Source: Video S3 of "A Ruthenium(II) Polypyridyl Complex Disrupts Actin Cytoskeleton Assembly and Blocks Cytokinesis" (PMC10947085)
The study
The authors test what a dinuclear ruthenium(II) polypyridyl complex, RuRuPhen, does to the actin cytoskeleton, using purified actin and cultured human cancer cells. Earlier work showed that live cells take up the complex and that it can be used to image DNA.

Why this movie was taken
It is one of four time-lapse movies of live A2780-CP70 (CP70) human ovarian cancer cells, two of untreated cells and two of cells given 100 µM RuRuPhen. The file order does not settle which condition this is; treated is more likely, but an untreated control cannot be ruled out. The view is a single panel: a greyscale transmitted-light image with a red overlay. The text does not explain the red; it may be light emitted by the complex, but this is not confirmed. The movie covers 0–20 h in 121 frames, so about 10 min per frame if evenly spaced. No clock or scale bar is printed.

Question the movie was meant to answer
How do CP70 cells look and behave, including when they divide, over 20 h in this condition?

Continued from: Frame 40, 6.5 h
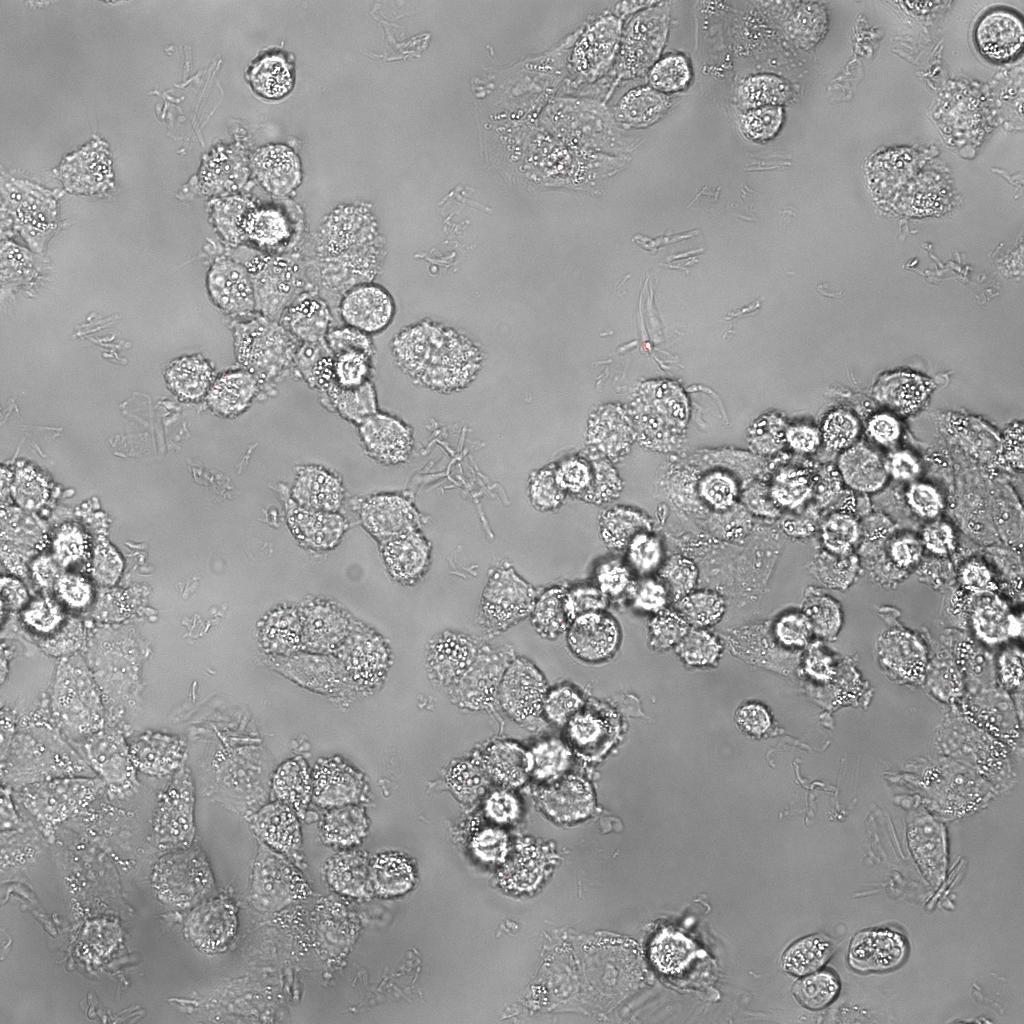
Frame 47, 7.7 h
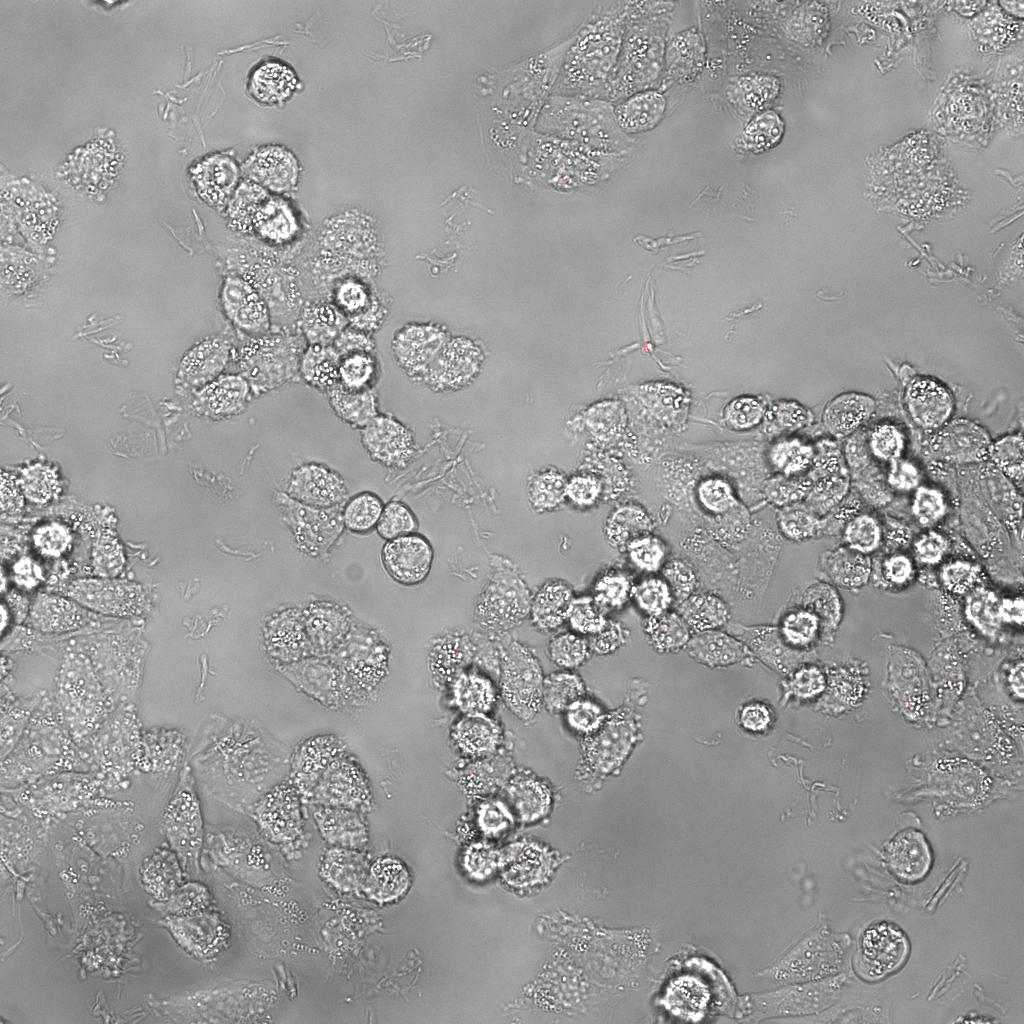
Division continues, and neighbouring cells now enter it almost together. Of the two cells that had compacted into one outline near the centre, both separate and become smooth spheres by 7.3 h, and one has two daughters at 7.7 h. They may be sisters sharing cell-cycle timing; their contact was evidently reversible. Spheres in both clusters also divide, and a flat cell in the lower-left group rounds by 6.7 h, shows a probable plate at 6.8 h and is a pair by 7.0 h.

The new daughters at the lower margin are already flat and tapered by 6.7 h, so adhesions can rebuild within about ten minutes. Their blebbing neighbour does not follow them: it stays compact and pushes out clear lobes on one side after another, so it is probably weakly anchored or stressed rather than dividing.

A spindle-shaped cell above them rounds up. The clear crescent beside the refractile round cell at the margin looks like the thin edge of an adherent neighbour, not a blister. Faint overlay specks over cells are too sparse to establish uptake.

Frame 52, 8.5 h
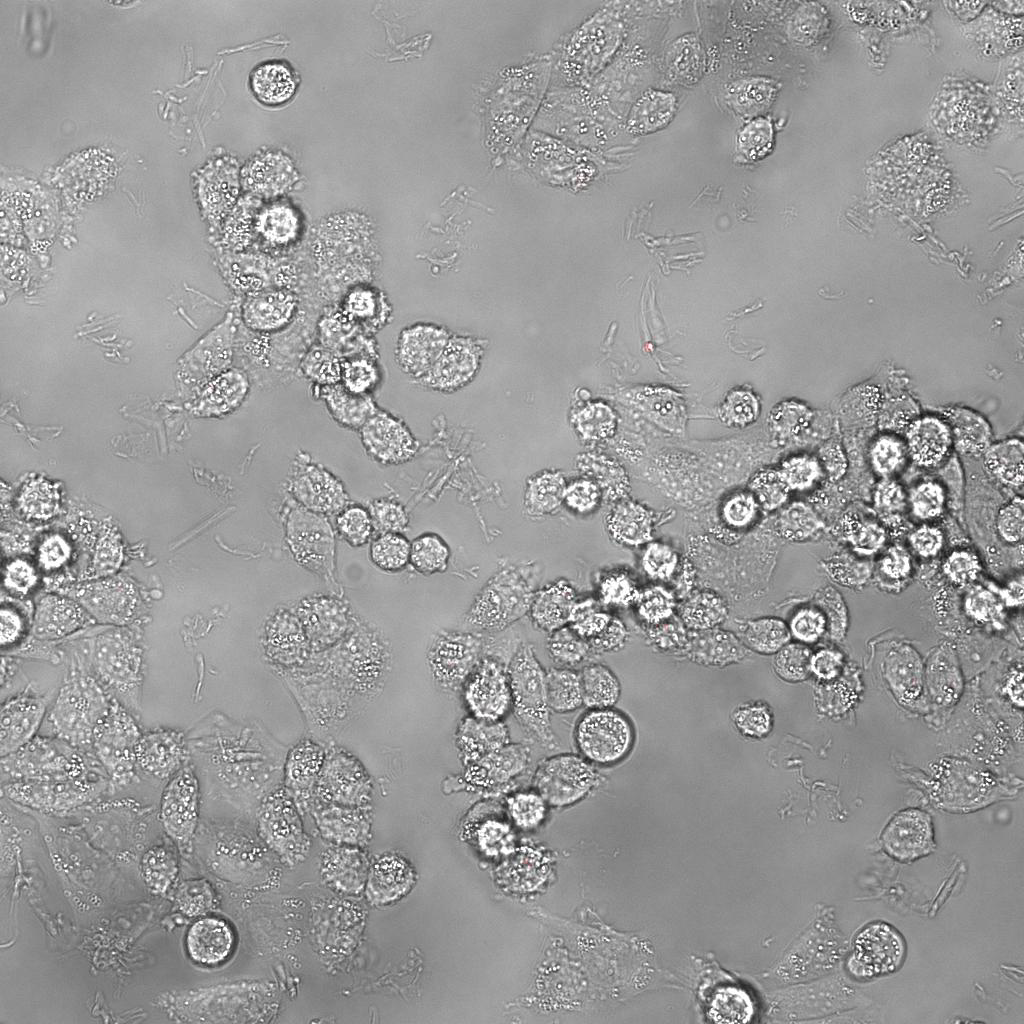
Mitosis continues at a normal-looking pace. The undivided partner of the central pair shows a probable metaphase plate at 8.2 h and is two cells at 8.3 h, about 40 min after its neighbour divided. This strengthens the idea of sisters with shared cell-cycle timing. All four daughters turn knobbly while staying in contact. A spindle-shaped cell below the right cluster rounds by 8.2 h and is replaced by two cells at 8.3 h, so its furrow closes quickly.

Two more cells prepare, probably for mitosis: the ragged spread cell beside the central chain draws in to a large smooth sphere, and a cell in the lower-left group does the same. Rounding alone is not proof, however: the spindle-shaped cell that rounded near the lower margin becomes rough and angular without visibly dividing.

The compact group of four extends a thin sheet downward, so protrusion still works. The blebbing cell at the lower margin is now lobed in nearly every view since 4.5 h without spreading or dividing, so its blebs are a lasting state of weak cortex or poor anchorage. Sparse overlay specks still do not establish uptake.

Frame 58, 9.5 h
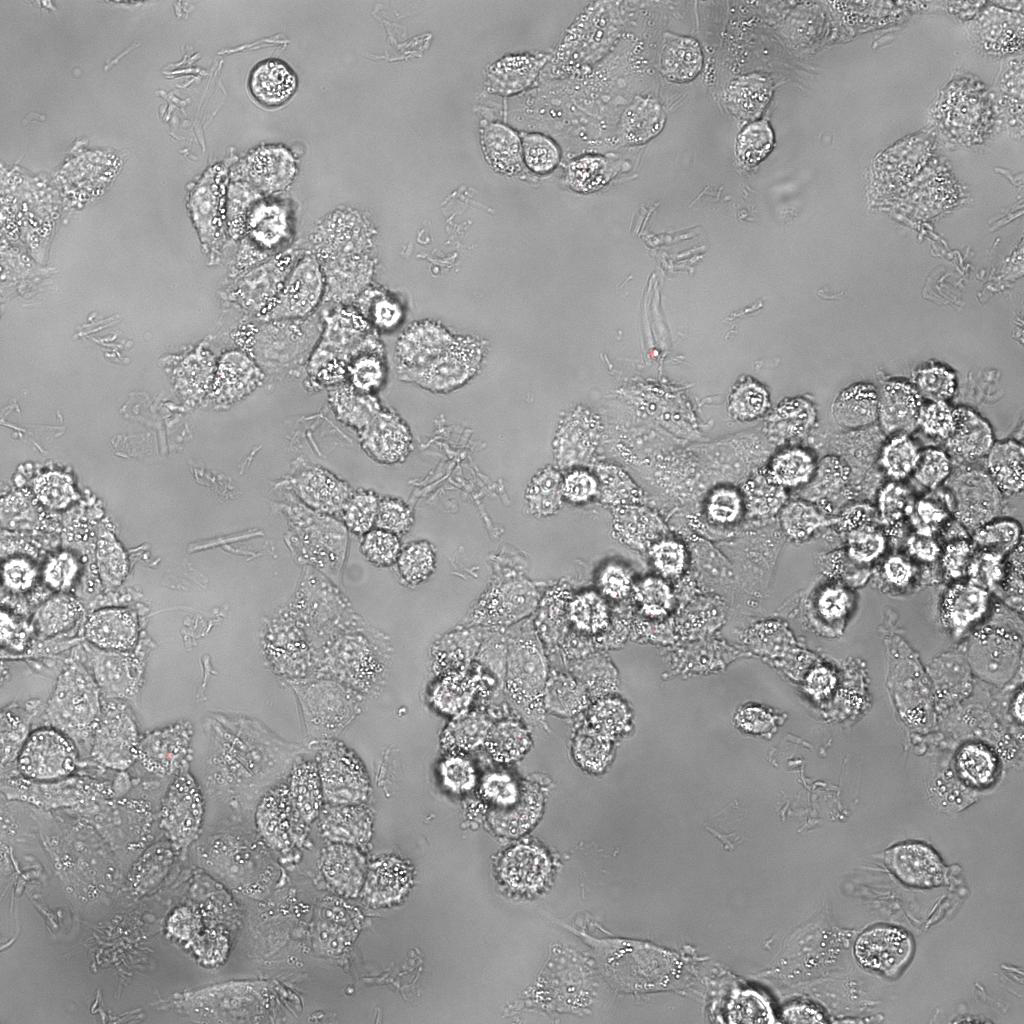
Mitosis keeps running to completion, and the rounding cells noted earlier do divide. The large sphere beside the central chain is two cells by 8.7 h; the lower-left one elongates at 8.7 h and is a pair by 8.8 h. Both pairs turn knobbly and remain compact, so respreading still lags behind furrowing.

Two neighbours in the upper island divide in succession. The left one releases, becomes a sphere by 8.8 h and appears to have split by 9.0 h; the lower one then rounds and pinches apart at 9.3 h. A thin strand still joins the first pair, perhaps an unsevered midbody bridge or a retraction fibre. A spread cell at the right, spherical by 9.0 h, is replaced at 9.5 h by a small bright cell and a granular companion, so it probably divided too, and a flat lower-left cell has newly rounded.

The isolated round cell near the top stays smooth for the whole hour without dividing, so it may be arrested or simply poorly attached. Overlay specks still do not show uptake.

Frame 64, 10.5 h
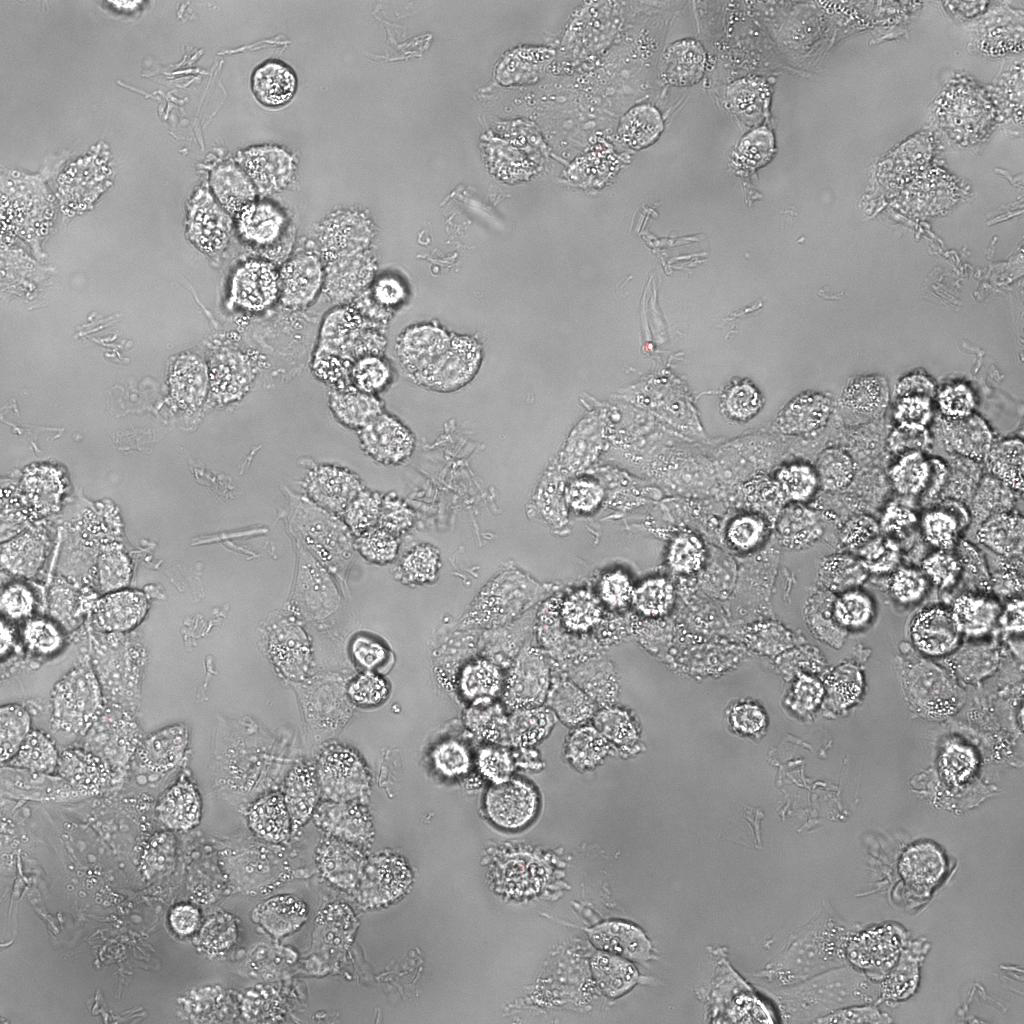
The cells are still completing mitosis, and one division now shows how quickly spreading can resume. The flat cell at the lower margin withdraws its processes, is a sphere by 10.2 h and two cells at 10.5 h. Its daughters are already oval with fine tapered ends, perhaps because retraction fibres kept some anchorage for rebuilding adhesions. A cell in the central flat group rounds at 10.0 h and is a compact pair at 10.5 h, while the lower-left sphere divides by 9.7 h.

Two neighbouring spheres in the right cluster appear to divide around 10.0–10.2 h. Other cells round up, including a large smooth one below the central cluster.

The rough sphere below that cluster flattens and sends out short projections, so a knobbly surface need not mean death. In the upper island, the strand is gone and the new pair compacts, by abscission or fibre release.

The isolated top cell remains round and undivided, favouring arrest or poor attachment. Overlay specks remain too sparse to show uptake.

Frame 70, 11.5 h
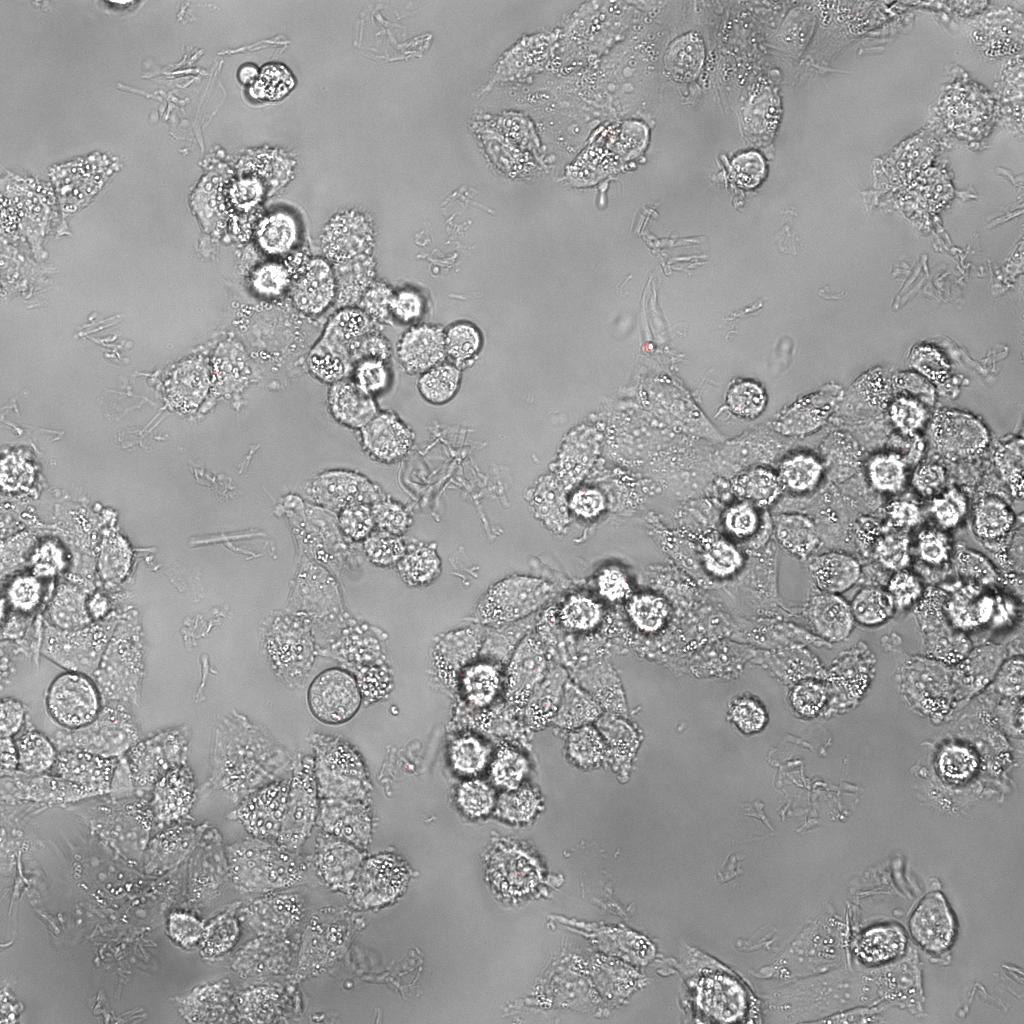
The culture still divides efficiently, but the isolated top cell ends its long rounded phase abruptly. Between 11.3 and 11.5 h it becomes a lobed, granular body with a clear bleb. It has been round since the first usable view, about eleven hours, far longer than the mitoses followed here, so this is probably the start of apoptosis in a cell that never anchored well; a disordered division is less likely.

In the compact pair beside the central chain, one partner withdraws into a smooth sphere, shows a probable metaphase plate at 11.2 h and is two cells by 11.5 h, so its spindle and contractile ring both work. The large sphere below the central cluster divides by 11.0 h and its daughters turn knobbly. Two more large spheres, in the left group and beside the lower-centre pair, remain undivided.

Respreading can be fast: the tapered lower-margin daughters are flattening by 10.7 h. The refractile cell nearby stays round against a flat, tapered neighbour, and the blebbing cell at that margin still throws out lobes. Overlay specks still do not show uptake.

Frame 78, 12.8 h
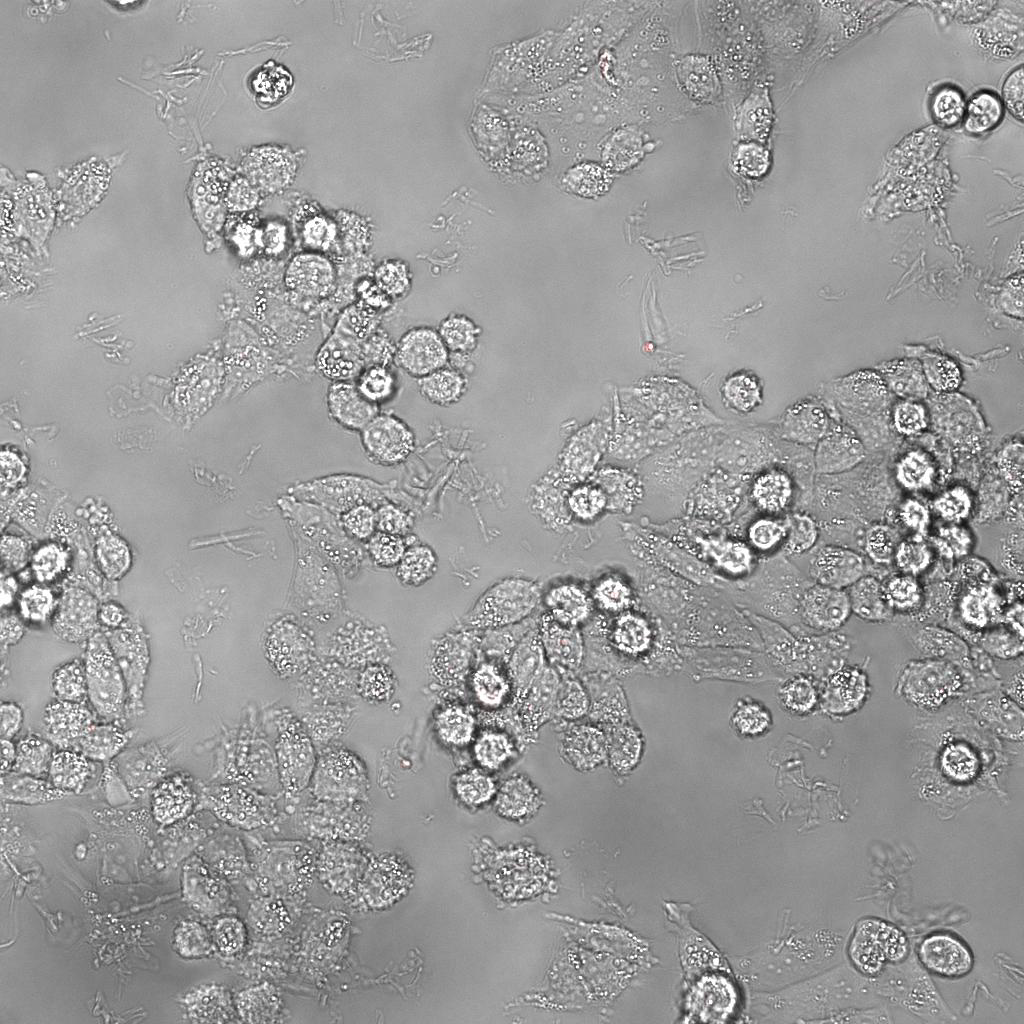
The cells still cut themselves in two, and the large spheres left pending now resolve. The one beside the lower-centre pair is two cells by 11.7 h, and flatter granular cells hold its place by 12.8 h. The left-group sphere is replaced by small knobbly cells, so it probably divided too. At the upper right a granular, spread cell is a smooth sphere by 12.5 h and two cells at 12.8 h, so its furrow closes rapidly.

The isolated top cell stays lobed, and its lobes change shape without ever resolving into two daughters. After so long a rounded phase, apoptotic blebbing, in which actomyosin squeezes a dying cell, now seems clearly likelier than a division.

The compacted pair in the upper island parts into two touching cells, so its contact was reversible. Flat cells beside the right cluster appear to close a gap, implying active protrusion. At the lower margin one compact cell goes on blebbing beside a smoother round one. Overlay signal on a curved object shifts across the upper island, suggesting a mobile surface particle rather than diffuse uptake.

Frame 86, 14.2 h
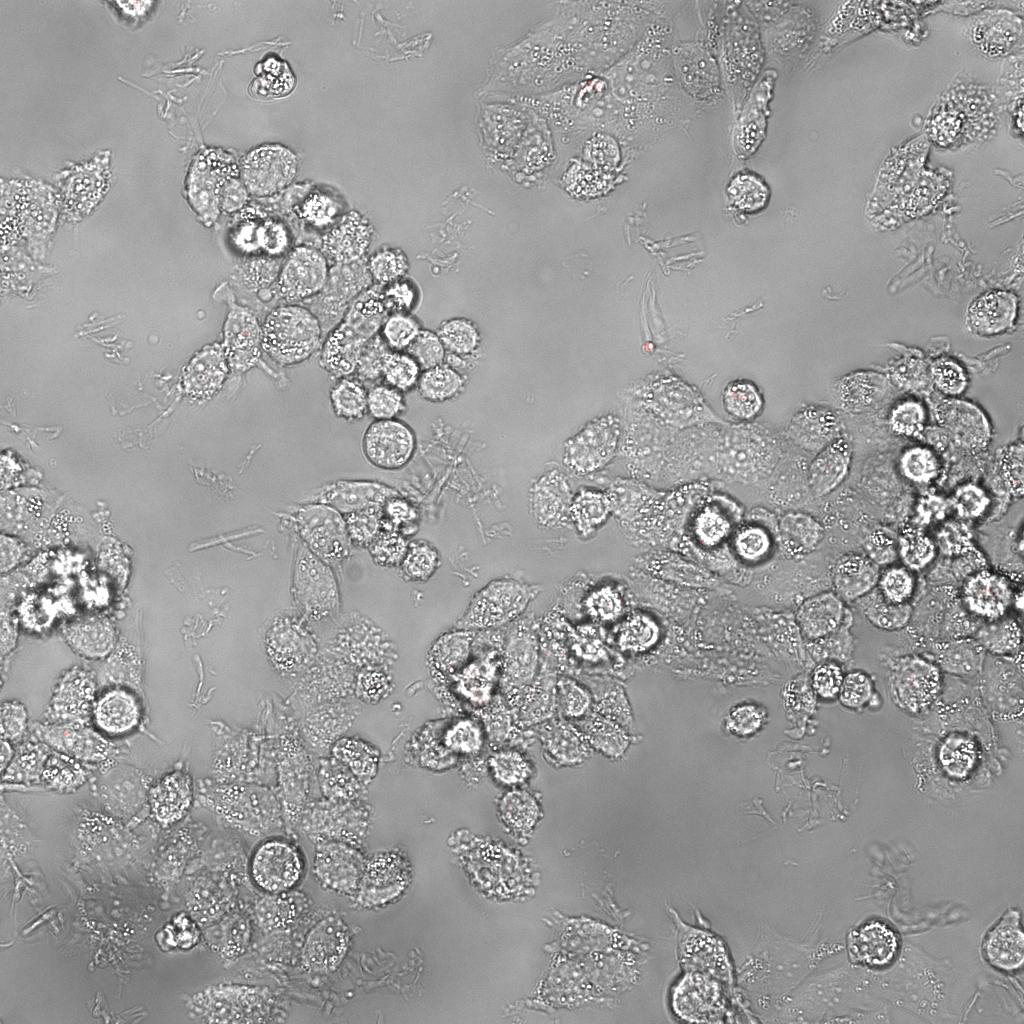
Most cells are still completing division, but probable cell death now appears beside it. In the central chain, the large sphere and a neighbour are replaced by smaller daughters by about 14.0 h. One of the touching cells below the right cluster becomes a smooth sphere by 13.5 h and is two cells by 14.2 h, while its partner flattens, so neighbours can rebuild adhesion and enter mitosis at different times. Two spheres in the lower-left group remain undivided.

The new upper-right daughters lose their smooth outlines by 13.0 h and then differ: one broadens into a granular, knobbly cell, while the other is still a small round body against it at 14.2 h. Sisters born together can therefore rebuild adhesion at different rates.

In the lower-left sheet, a small round cell becomes refractile and lobed between 13.7 and 14.0 h, perhaps because apoptotic actomyosin contraction drives blebbing. The isolated top cell stays compact and lobed, which further favours death over normal division. The overlay remains punctate, over the solitary round cell and a refractile cell at the edge of the right cluster, so neither uptake nor a treatment effect is established.

